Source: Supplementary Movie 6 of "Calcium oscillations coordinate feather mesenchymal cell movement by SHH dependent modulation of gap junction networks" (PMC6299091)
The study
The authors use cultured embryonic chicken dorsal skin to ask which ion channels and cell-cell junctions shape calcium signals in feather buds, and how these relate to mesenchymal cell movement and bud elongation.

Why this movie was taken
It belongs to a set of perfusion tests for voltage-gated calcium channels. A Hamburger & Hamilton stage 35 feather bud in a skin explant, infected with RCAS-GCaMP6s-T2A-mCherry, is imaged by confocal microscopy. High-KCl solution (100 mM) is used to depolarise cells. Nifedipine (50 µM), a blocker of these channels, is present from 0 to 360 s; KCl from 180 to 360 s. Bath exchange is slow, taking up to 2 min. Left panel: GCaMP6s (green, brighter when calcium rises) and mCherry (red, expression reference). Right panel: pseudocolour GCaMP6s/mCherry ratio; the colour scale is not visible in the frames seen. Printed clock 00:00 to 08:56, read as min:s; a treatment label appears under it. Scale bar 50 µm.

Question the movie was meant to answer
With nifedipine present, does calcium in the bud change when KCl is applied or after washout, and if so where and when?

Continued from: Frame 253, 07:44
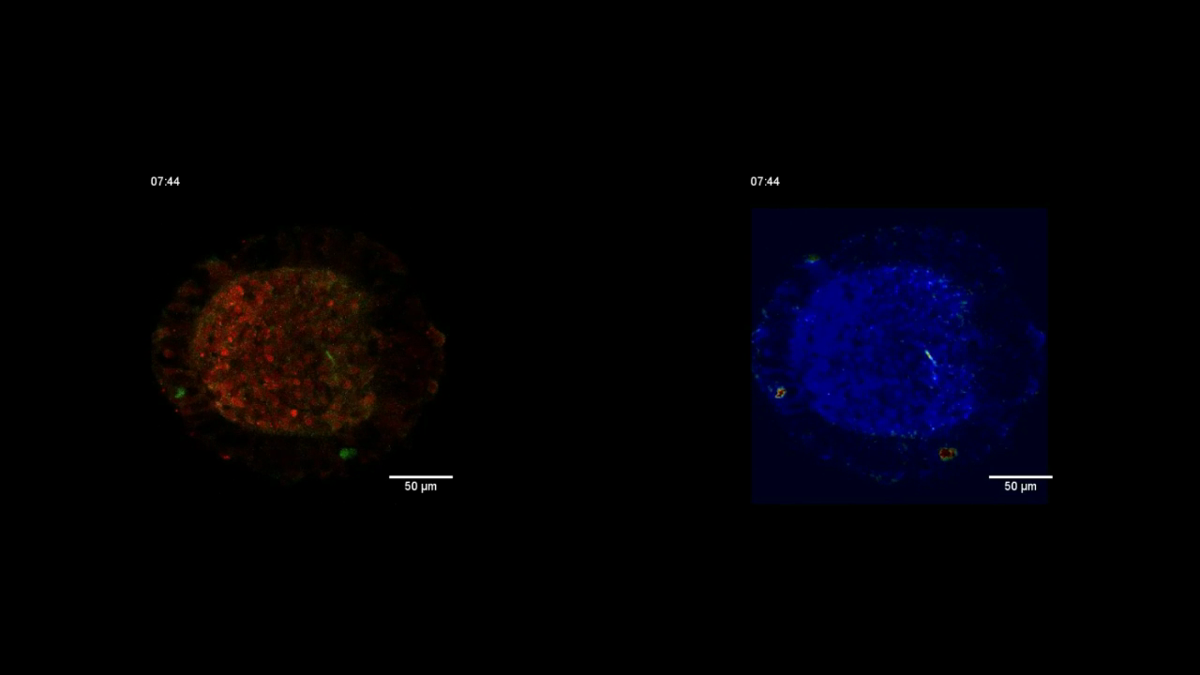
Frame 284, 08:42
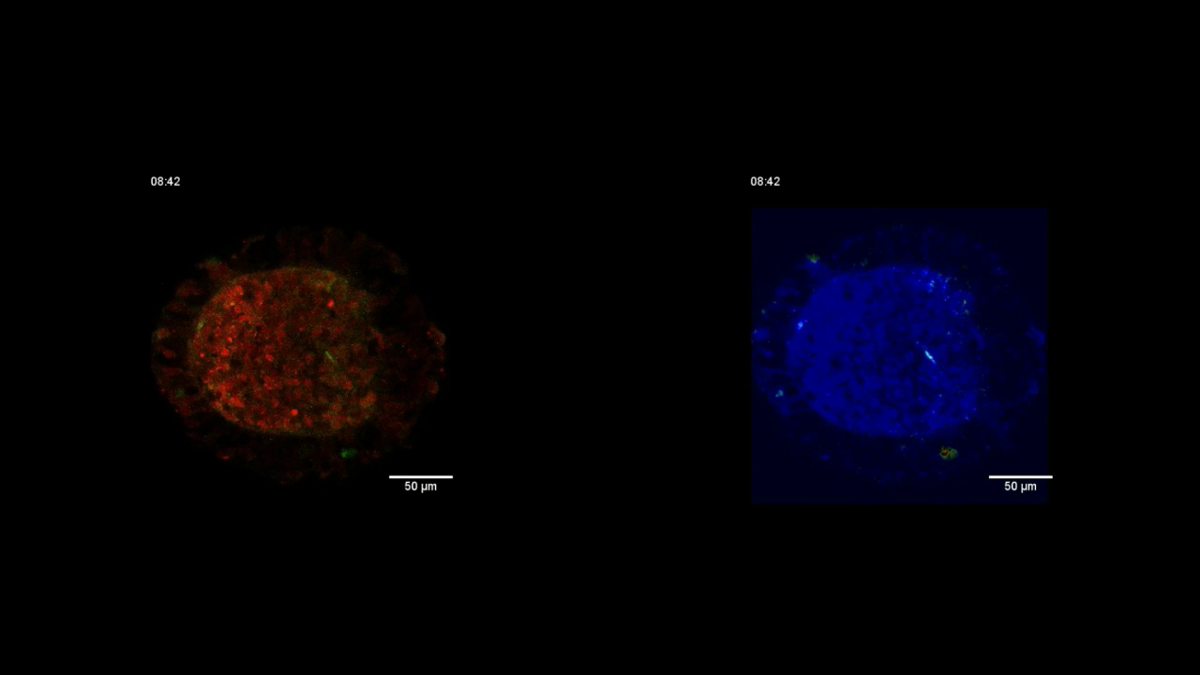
The mesenchyme still shows no collective calcium rebound, even after about 160 s of washout when bath exchange should be complete, so its ratio stays low with no wave. A late influx on nifedipine release now looks unlikely within this recording, although drug held in the tissue could delay it, and KCl washing out at the same time makes this a weak test of whether the channels have recovered.

One cell, or a tight pair, at the core margin on the strongly mCherry-positive flank does fire. It is silent at 08:03, bright in GCaMP6s and ratio at 08:14, only a remnant at 08:23 and gone by 08:31. Nearby mCherry landmarks hold as it fades, so this is probably a real transient, from channel entry or ER release followed by clearance. A weaker spot about 20 µm along the margin at 08:42 follows a quiet gap, so it is more likely separate activity than spread. Whether nifedipine removal permits these events is unknown, since lone transients occurred throughout.

The rim cell that rose at 07:27 falls to about half by 08:07 and has lost most of its signal by about 08:26, supporting a transient of roughly a minute. The specks along the weaker-mCherry margin thin as mCherry recovers. The slender cell or process stays high.

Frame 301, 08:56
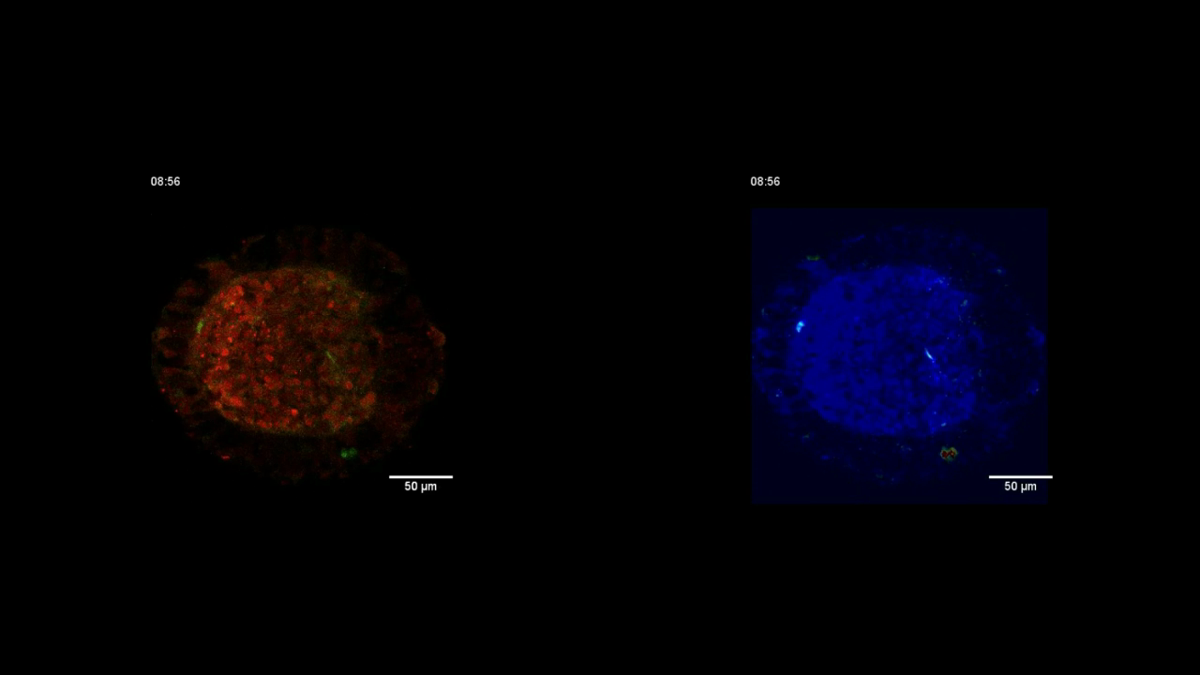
The mesenchyme ends the recording with no collective rebound after almost three minutes of washout. Its GCaMP6s remains about a third above its level when KCl began and does not fall back, whereas in a KCl-only bud the core returns almost to baseline within four minutes of KCl removal. This small lasting rise is therefore unlikely to be a simple KCl response.

One cell, or a tight pair, at the core margin on the strongly mCherry-positive flank is the exception. The weak spot noted at 08:42 grows stepwise in GCaMP6s and ratio through 08:48 and 08:53 and is still high at 08:56, so its clearance is not seen. Channel entry or ER release could drive this rise, but some core mCherry landmarks change, so focus may add to it. Its neighbours stay quiet. The slender cell or process stays high.

Lone transients show that at least some cells have working sensor and can raise calcium, and the KCl-only bud shows that same-stage mesenchyme can respond strongly to KCl. The core's near silence in KCl therefore fits nifedipine blocking L-type entry. What remains untested is whether this particular bud would have responded without the drug, and how far it was depolarised.

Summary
Feather-bud mesenchyme keeps cytosolic calcium low by pumping it out or into the ER. Depolarisation should raise calcium only where voltage-gated channels open, and nifedipine should block the L-type ones. Throughout the movie the core stays at a low GCaMP6s/mCherry ratio: in nifedipine alone (00:00 to 03:00), through KCl plus nifedipine (03:00 to 06:00) and during washout to 08:56. No wave or shared flash crosses it. Core GCaMP6s only creeps up, by about a third during KCl and about 45% by 06:50, then stays near that level.

Stronger activity is confined to single cells or small sites. Transients occur before KCl (a margin cell at 01:17, again at about 02:30), during it (a rim cell and a margin cell about 20 µm apart at 04:43 to 05:00, and a rim cell at 05:22) and after it (the first margin site again and a second core site at about 06:50 to 07:10, a rim cell from 07:27 at the site of one that was high until about 02:05, and a margin cell at 08:14). Another margin site rises from 08:42 and is still high at the end. A slender cell or process in the core appears from about 03:20 and stays high. A rim cell brightens by 04:57 and is still bright at 08:56. Some sites fire close together in time, but no signal is seen travelling between them.

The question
With nifedipine present, KCl evokes no collective calcium rise in the mesenchyme, and none follows washout. Frames at 04:57 and from 04:57 to 05:55, when exchange should be complete, show the first; 07:44 and 08:56 show the second. In a bud of the same stage from the same study given KCl alone for three minutes, core GCaMP6s starts to rise after about 45 to 60 s, reaches about sixfold and returns almost to baseline within four minutes of KCl removal. Here the same KCl period brings only about a one-third increase, with no peak and no return.

The movie therefore answers what happened clearly for large responses, and the comparison supports block of L-type entry over slow delivery or a general lack of channels. It does not exclude weaker depolarisation or fewer channels in this particular bud. Because similar transients preceded KCl, the isolated events cannot be tied to it. Washout is a weak test of channel recovery, since KCl leaves together with the drug.

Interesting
The slender core structure, about 10 to 12 µm long, climbs in GCaMP6s through the KCl period, is brightest at about 05:20 to 06:20 and stays high while its neighbours stay quiet. It might be a nerve or vessel-associated process, or a stressed cell. I am fairly sure of the signal but unsure of its identity; staining for neuronal and endothelial markers, with z-stacks, would test this.

The rim cell that brightens between 04:49 and 04:57 stays high after KCl is withdrawn. It could have nifedipine-insensitive entry or be damaged, and focus could contribute. Confidence is low to moderate; a viability dye and calcium-free medium would help separate these.

Core GCaMP6s rises slowly even between frames with matching mCherry landmarks, most along the weaker-mCherry side and the margin. It rises faster after KCl begins and does not reverse on washout. mCherry meanwhile falls and partly recovers across the whole bud, so the ratio overstates the change, and bright specks multiply when mCherry is lowest. The GCaMP6s rise itself could be residual entry, an effect of the drug, or slow drift in depth. High nifedipine (10 µM or more) raises resting calcium irreversibly in cultured hippocampal neurons and astrocytes [PMC8508770], so 50 µM might do something similar here; that is a guess. Confidence in the signal is moderate and in its cause low. Nifedipine without KCl, a lower dose, and a calcium-insensitive GFP paired with mCherry would test it.

